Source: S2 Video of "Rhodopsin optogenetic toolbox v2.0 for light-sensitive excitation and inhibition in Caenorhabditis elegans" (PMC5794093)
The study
The authors express light-sensitive rhodopsins, known and newly engineered, in worm body-wall muscles or cholinergic neurons, illuminate the animals, and measure body length from videos as a readout of muscle state.

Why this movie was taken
It is a representative behavioural recording of a worm expressing ACR1(C102A), a point mutant of a light-gated anion channel from the alga Guillardia theta, fused to eYFP, in body-wall muscle (the caption writes ACR1(C102)). Single panel: one freely moving young adult hermaphrodite, raised with the cofactor all-trans retinal, on an agar plate without bacteria, seen dark on a red background in transmitted light at 10x; no fluorescent marker is being read out. The movie covers the time before and during the light stimulus. In the corresponding assay the stimulus is 470 nm, 1 mW/mm2, 2 s; whether this clip used exactly these settings is not stated. Light onset time, frame interval and scale are not given.

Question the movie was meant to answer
Do the worm's body length and movement change when the stimulation light is turned on, and if so how?

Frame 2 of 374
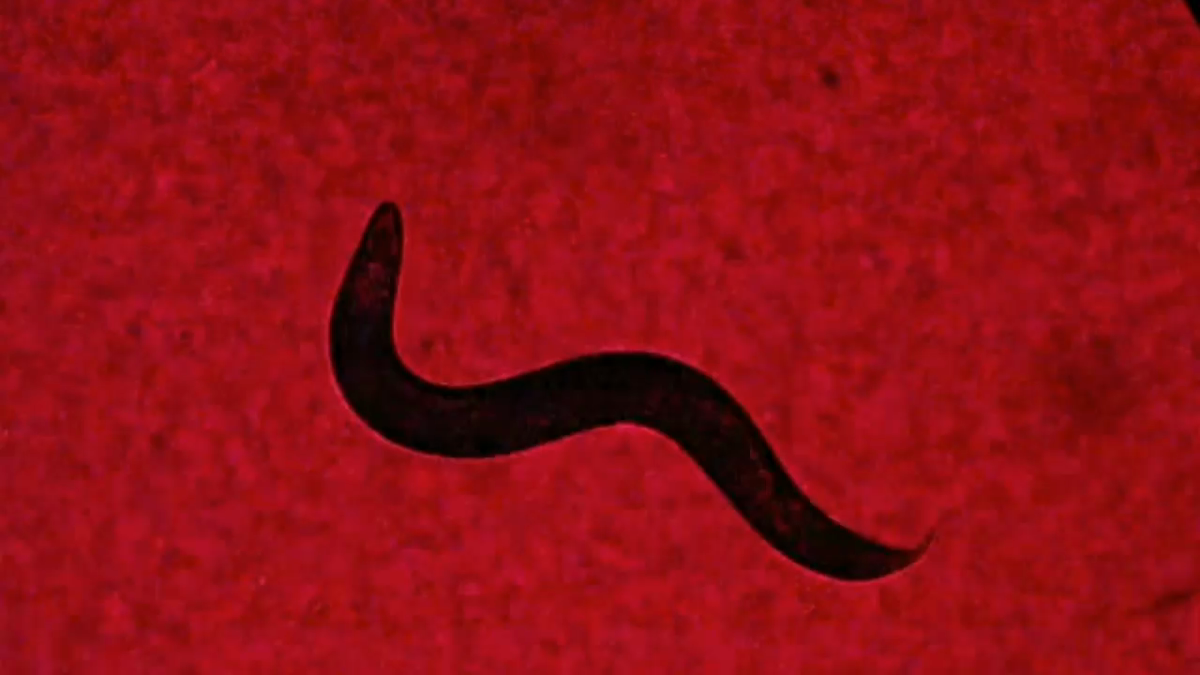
The worm's body wall is probably still under normal motor control here, with the muscle channel closed. One frame cannot show movement, but the body holds a smooth S-shaped wave from the blunt head to the whip-like tail, so opposite sides are contracted at different points along its length, as in crawling.

In *C. elegans*, 95 body-wall muscle cells form dorsal and ventral bands beneath an elastic cuticle, working against a pressurised interior. Cholinergic motor neurons excite muscle on one side while GABAergic neurons relax the opposite side, and alternating this along the body makes the travelling bend. Because resting muscle keeps some tone, overall body length reports the balance of contraction: relaxed worms lengthen, contracted ones shorten.

The experiment adds ACR1(C102A) to these muscles. Supplied retinal lets the channel absorb light and open to chloride. If chloride's equilibrium potential lies near or below rest, opening should clamp the membrane against excitation, reducing calcium entry, so the worm should relax, lengthen and stop bending. Equivalent cysteine mutations slow channel closing in other work, so the effect may outlast the light.

The deep bends and uniformly firm outline give no sign of paralysis, and this posture is the baseline for later comparison.

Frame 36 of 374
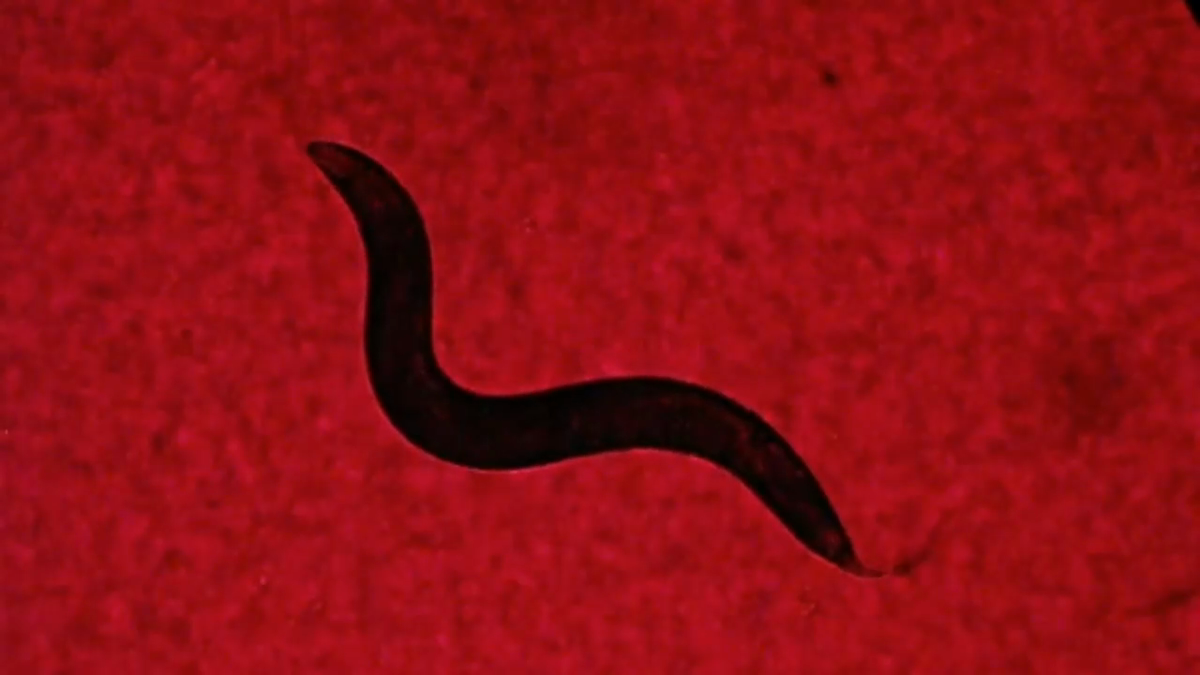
The worm is crawling forward, so its motor circuit and muscles are still working together and there is no sign that ACR1 is silencing them. The head first curls further toward the inside of the anterior bend, with little advance. It then uncurls and swings to the opposite side as the body moves forward, so excitation in the head and neck muscles has probably switched between the dorsal and ventral sides.

A new neck bend forms behind the nose, while the older bends pass tailward along the body, which is what pushes the worm forward. They also drift rearward over the agar by roughly 8% of a body length, about as far as the tail advances, so roughly half of the wave is lost as slip. In *C. elegans*, B-type cholinergic motor neurons drive this wave, with proprioception helping each segment follow the one ahead.

The tail is drawn forward along the path, leaving a faint groove. Body length stays within a few percent, so this remains a pre-response baseline, although light onset is unmarked.

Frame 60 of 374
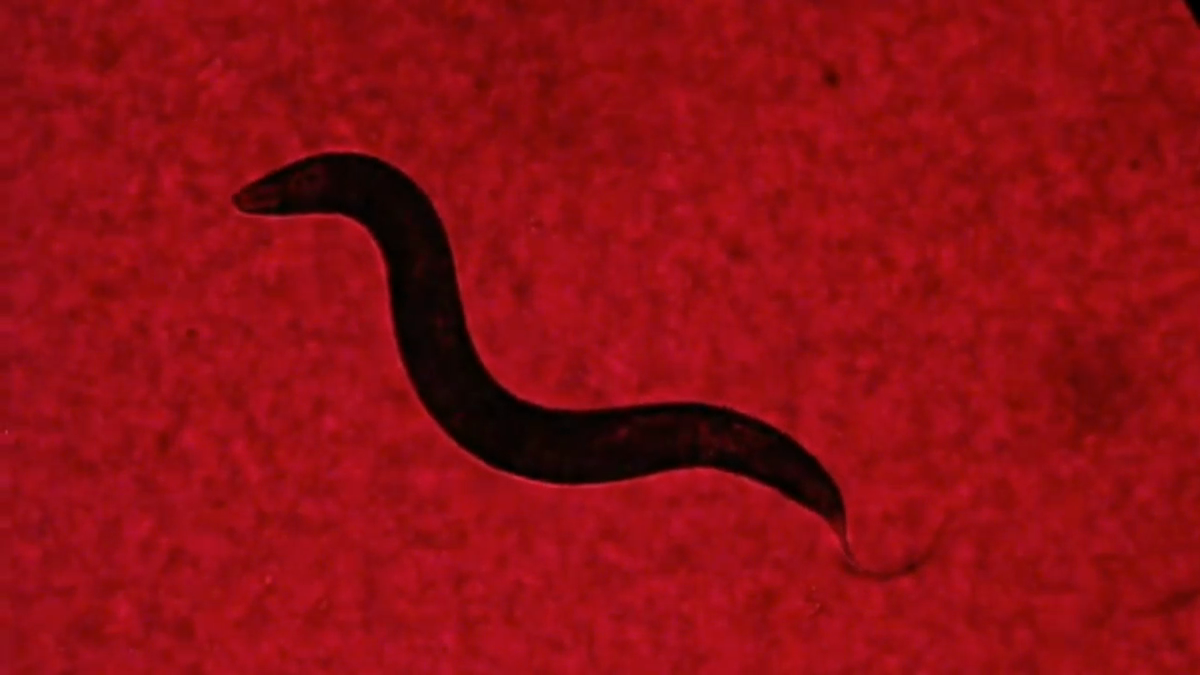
The worm is still driving a head-to-tail wave of contraction, so excitation is reaching its muscles and ACR1 shows no silencing effect yet. The head bends further toward the side it swung to earlier, at first quickly and then more slowly, as the neck bend deepens. Muscle on the inner side of that bend is probably being excited by cholinergic input while GABAergic input relaxes the opposite side.

Farther back, the mid-body bend becomes shallower and shifts tailward, and the next bend passes toward the tail ahead of it. The mid-body bend also keeps moving rearward over the agar, so part of the wave is again lost as slip while the body advances only modestly. The tail is still drawn forward, trailing a fine curved line.

The slowing head is weak evidence of inhibition, because head swings naturally slow near their turning point. The body shows no clear lengthening, though the tail tip is hard to separate from its track.

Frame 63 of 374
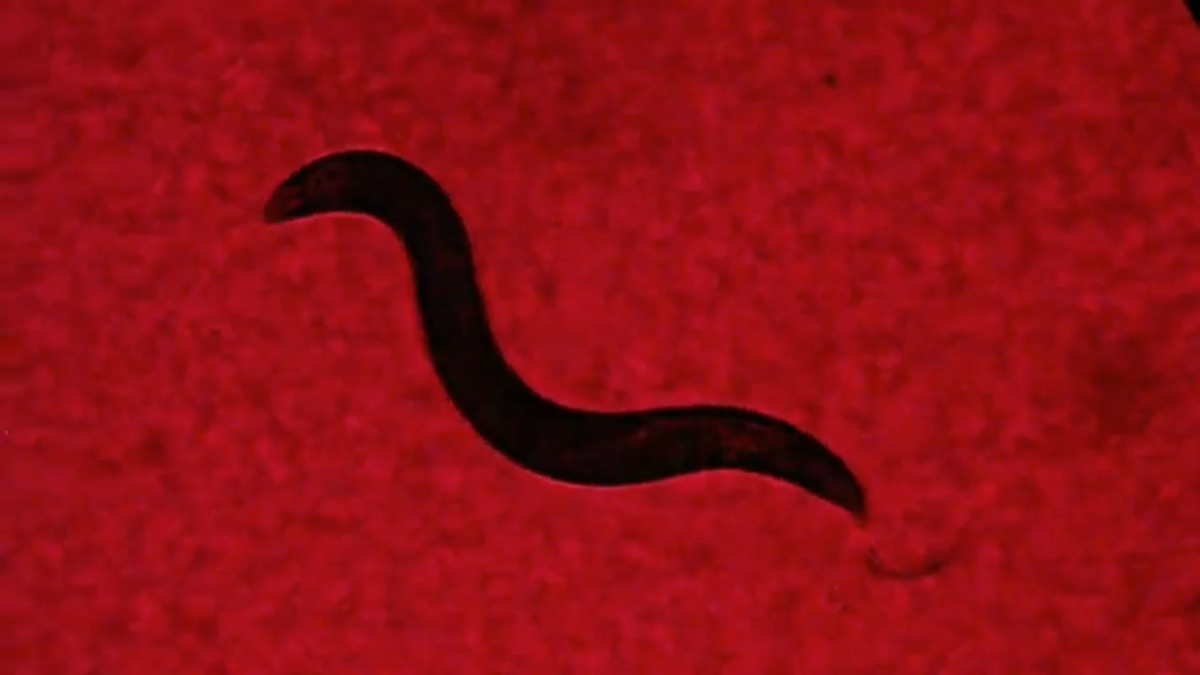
The worm is still actively bending its head, so its head and neck muscles are being excited and contracting unequally on the two sides, with no sign yet of ACR1 silencing them. The nose curls further toward the inside of the neck bend, continuing the earlier swing. Calcium-driven contraction on that side, with the opposite side relaxing, probably produces the curl.

Marks on the agar shift along with the body, so the stage or camera is now moving and most of the apparent backward displacement is not locomotion. Relative to those marks, the neck bend stays nearly in place and the back of the body creeps only slightly forward along its track, so the gain in ground is small over this very short interval.

The bends have not flattened and the body has not clearly lengthened, as general muscle relaxation would predict. The whip-like tail tip is blurred, so a small length change cannot be judged.

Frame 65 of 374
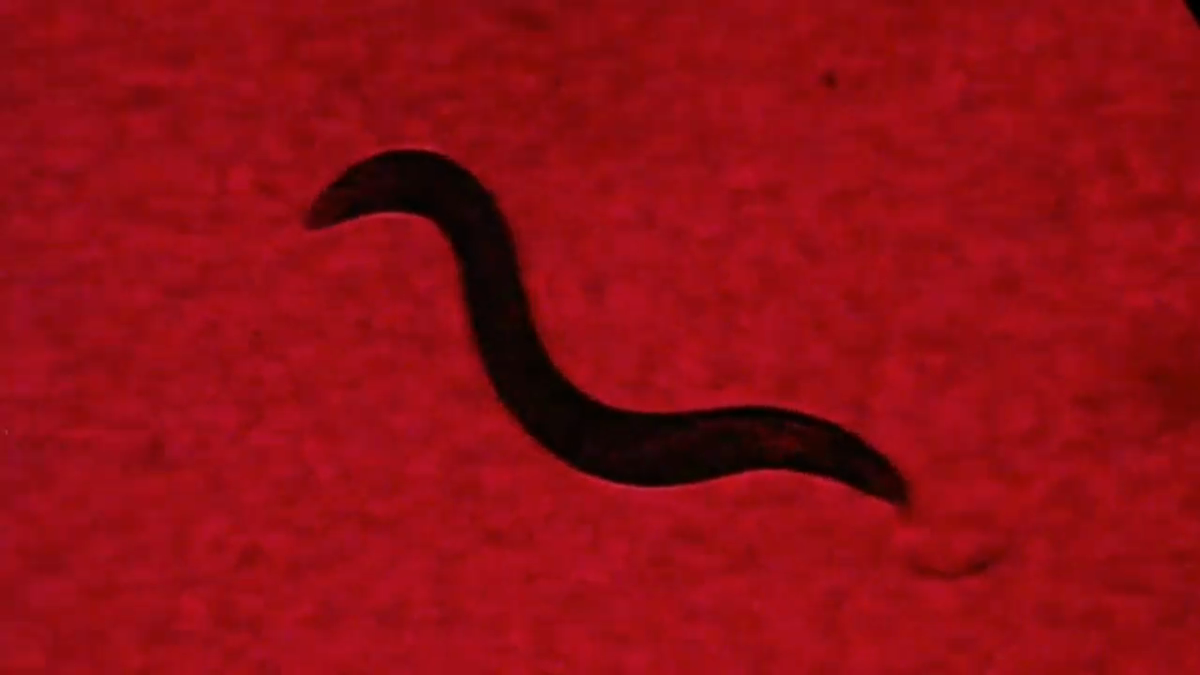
The worm is still creeping forward along its own track, so its muscles remain under motor control and ACR1 shows no silencing effect. Almost all of the body's apparent backward displacement is stage motion, because the groove behind the tail and the agar texture shift with it.

Relative to the agar, the mid-body and rear bends stay nearly in place while the tail is drawn a little farther forward, away from its groove. The nose turns slightly more toward the inside of the neck bend. This fits slow sliding through fixed bends, with head muscle on the inner side probably still contracting near the end of its swing.

The bends do not flatten and the body does not clearly lengthen, as relaxation would predict. The interval is too short to tell a turning head from an early slowing, and the blurred tail tip hides small length changes.

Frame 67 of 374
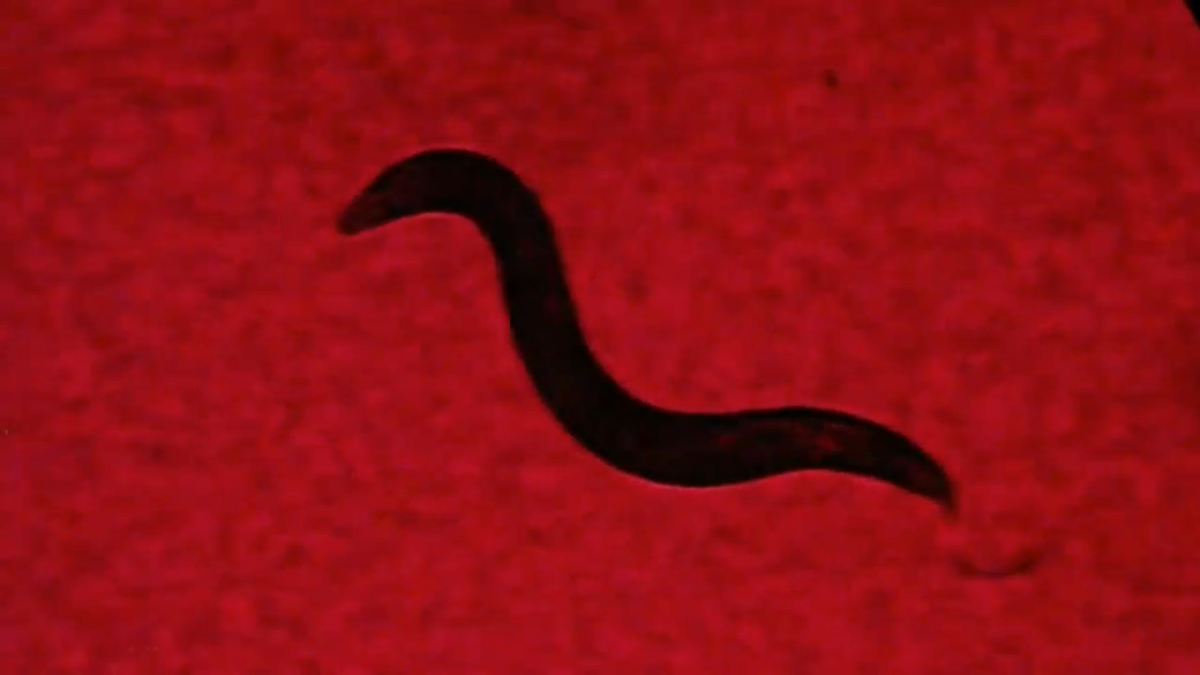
The worm is still holding its travelling-wave posture under muscle tone, but it does almost no crawling in this very short interval. The groove and agar texture shift together with most of the body, so stage motion accounts for nearly all the apparent displacement. Relative to the groove, the tail barely moves, unlike the small forward pull in the last note, and the rear and mid-body bends stay nearly in place.

Only the head changes measurably: the nose edges forward over the agar without clearly curling further. Head muscle probably no longer increases its one-sided contraction there, as expected near the turning point of a swing.

Because the nose advances while the tail stays put, the straight-line distance between them grows by roughly 2%. A slight opening of the head bend or tail-tip blur could produce that, so it is not yet evidence of ACR1-driven relaxation. The bends remain deep, although a brief pause with bends retained could not by itself exclude early inhibition.

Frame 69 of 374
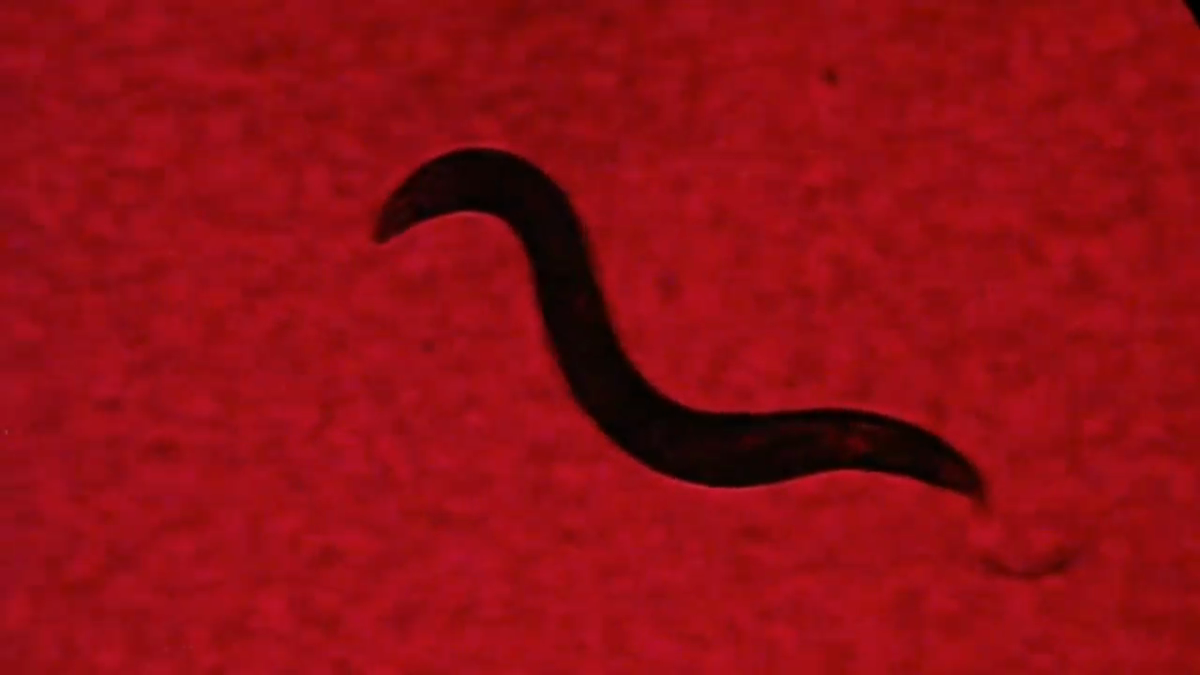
The worm is bending its head again while the rest of the body stays almost still, so its head muscles are still contracting unequally and ACR1 shows no silencing effect there. The nose tip turns further toward the inside of the neck bend, over both halves of the interval. Contraction of the inner-side muscle, with relaxation opposite, is the probable cause. This corrects my last note: the swing had only paused, or its progress was too small to see, and had not reached its turning point.

The neck, mid-body and tail shift together with the groove and agar texture, so stage motion explains their displacement and the worm gains almost no ground. The nose-to-tail distance falls by about as much as it rose before, so that rise was head posture or measurement noise, not lengthening. The still trunk keeps its deep bends. Active crawling is not visible there, so inhibition of trunk muscle cannot be excluded by this short pause alone.

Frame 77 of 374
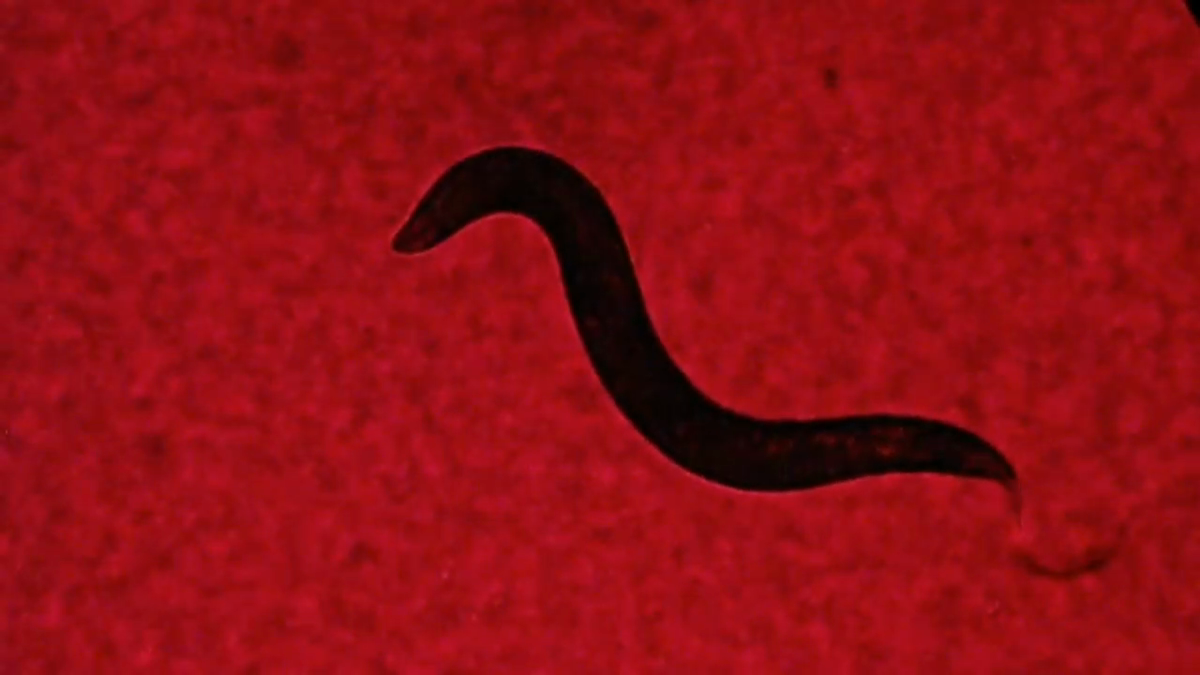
The worm is crawling forward again at a slow pace, so its trunk muscles are still under motor control and ACR1 shows no sign of silencing them. Stage motion ends partway through the interval. Relative to the groove, both nose and tail advance by a similar small amount, while the neck bend stays in place and the body slides through it. The trunk stillness in the last note was therefore a brief pause, or movement too slow to detect, rather than inhibition.

The head also changes phase. Its inward curl stops deepening, and the nose tip turns slightly outward while the neck bend behind it persists. Excitation is probably starting to shift to the muscle on the opposite side of the nose, as at the start of a return swing. Loss of tone on the inner side alone could look similar, but the continued advance makes general relaxation unlikely.

The nose-to-tail distance is nearly unchanged and the bends remain deep, so there is no measurable lengthening.

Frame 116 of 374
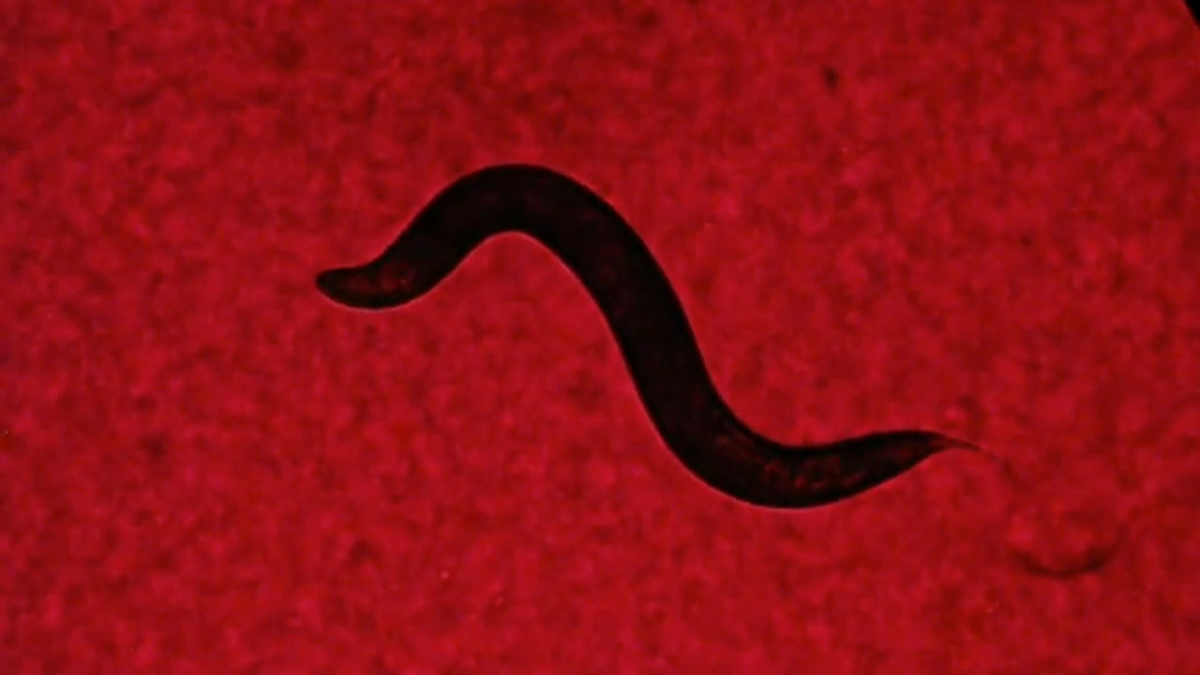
The worm completes a head swing and starts the opposite one while crawling forward, so excitation is still alternating between its head muscles and ACR1 shows no silencing effect. At first the nose curls slowly further inward, so the slight outward turn in my last note was not the start of the return swing. The head then reverses and extends quickly to the opposite side, forming a new bend behind the nose. A switch in cholinergic excitation to muscle on the other side, with GABAergic relaxation of the previously contracted side, is the probable cause. Passive loss of tone could straighten the head but would not readily bend it the other way.

The tail is drawn forward by about a tenth of a body length and unhooks from its curl as the wave passes toward it. The groove and agar stay still, so the rearward shift of the trunk bends is real slip during propulsion. The bends remain deep and the body does not clearly lengthen.

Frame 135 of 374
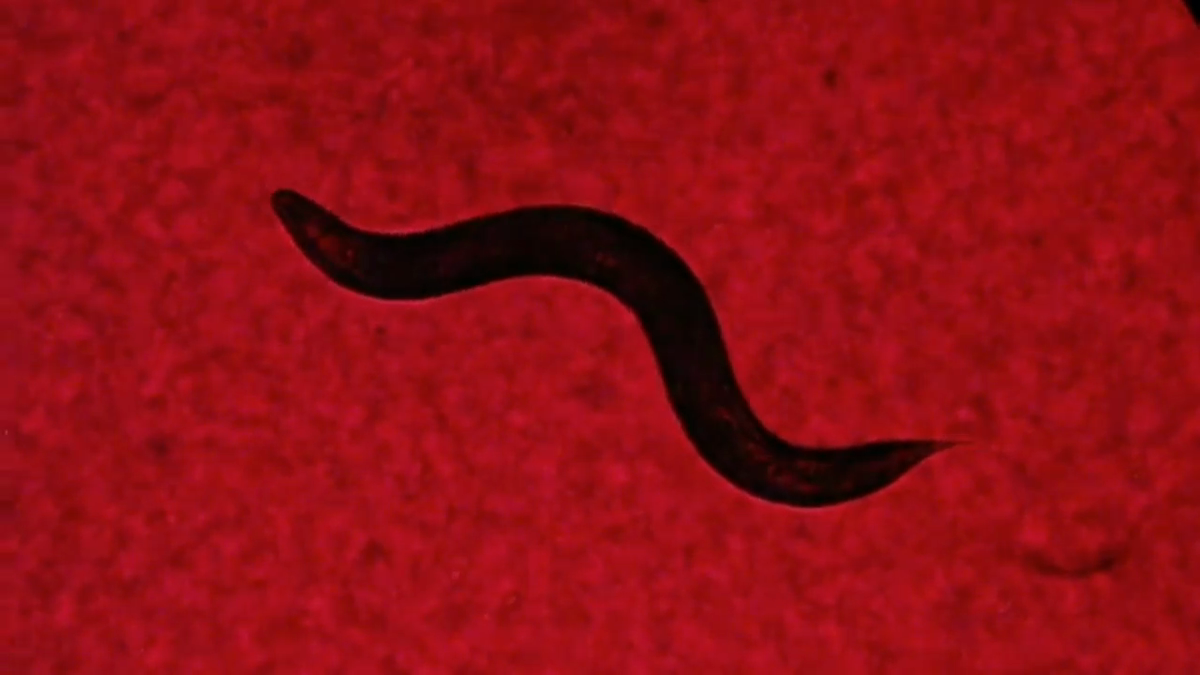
The worm completes the new head bend and passes the previous one tailward, so its motor circuit is still driving alternating contraction and ACR1 shows no silencing effect. The head keeps swinging steadily to the opposite side, and the bend behind the nose widens and moves into the neck. Muscle on the inner side there is probably being excited by cholinergic neurons while the other side is relaxed.

Behind it, the anterior bend unrolls at its front but re-forms farther back, while the rear bend tightens slightly. General loss of muscle tone would flatten all of them, so this redistribution fits a travelling wave better, with each segment probably taking up the curvature of the one ahead.

The agar stays still until the stage starts to move in the last few frames. The anterior bend nevertheless shifts rearward over it while the rear bend holds its place and the tail advances only slightly, so part of the wave is again lost as slip. The nose-to-tail distance grows by roughly 9%, but the straighter anterior body can account for nearly all of it, since length along the body is not clearly changed. This is not evidence of relaxation.

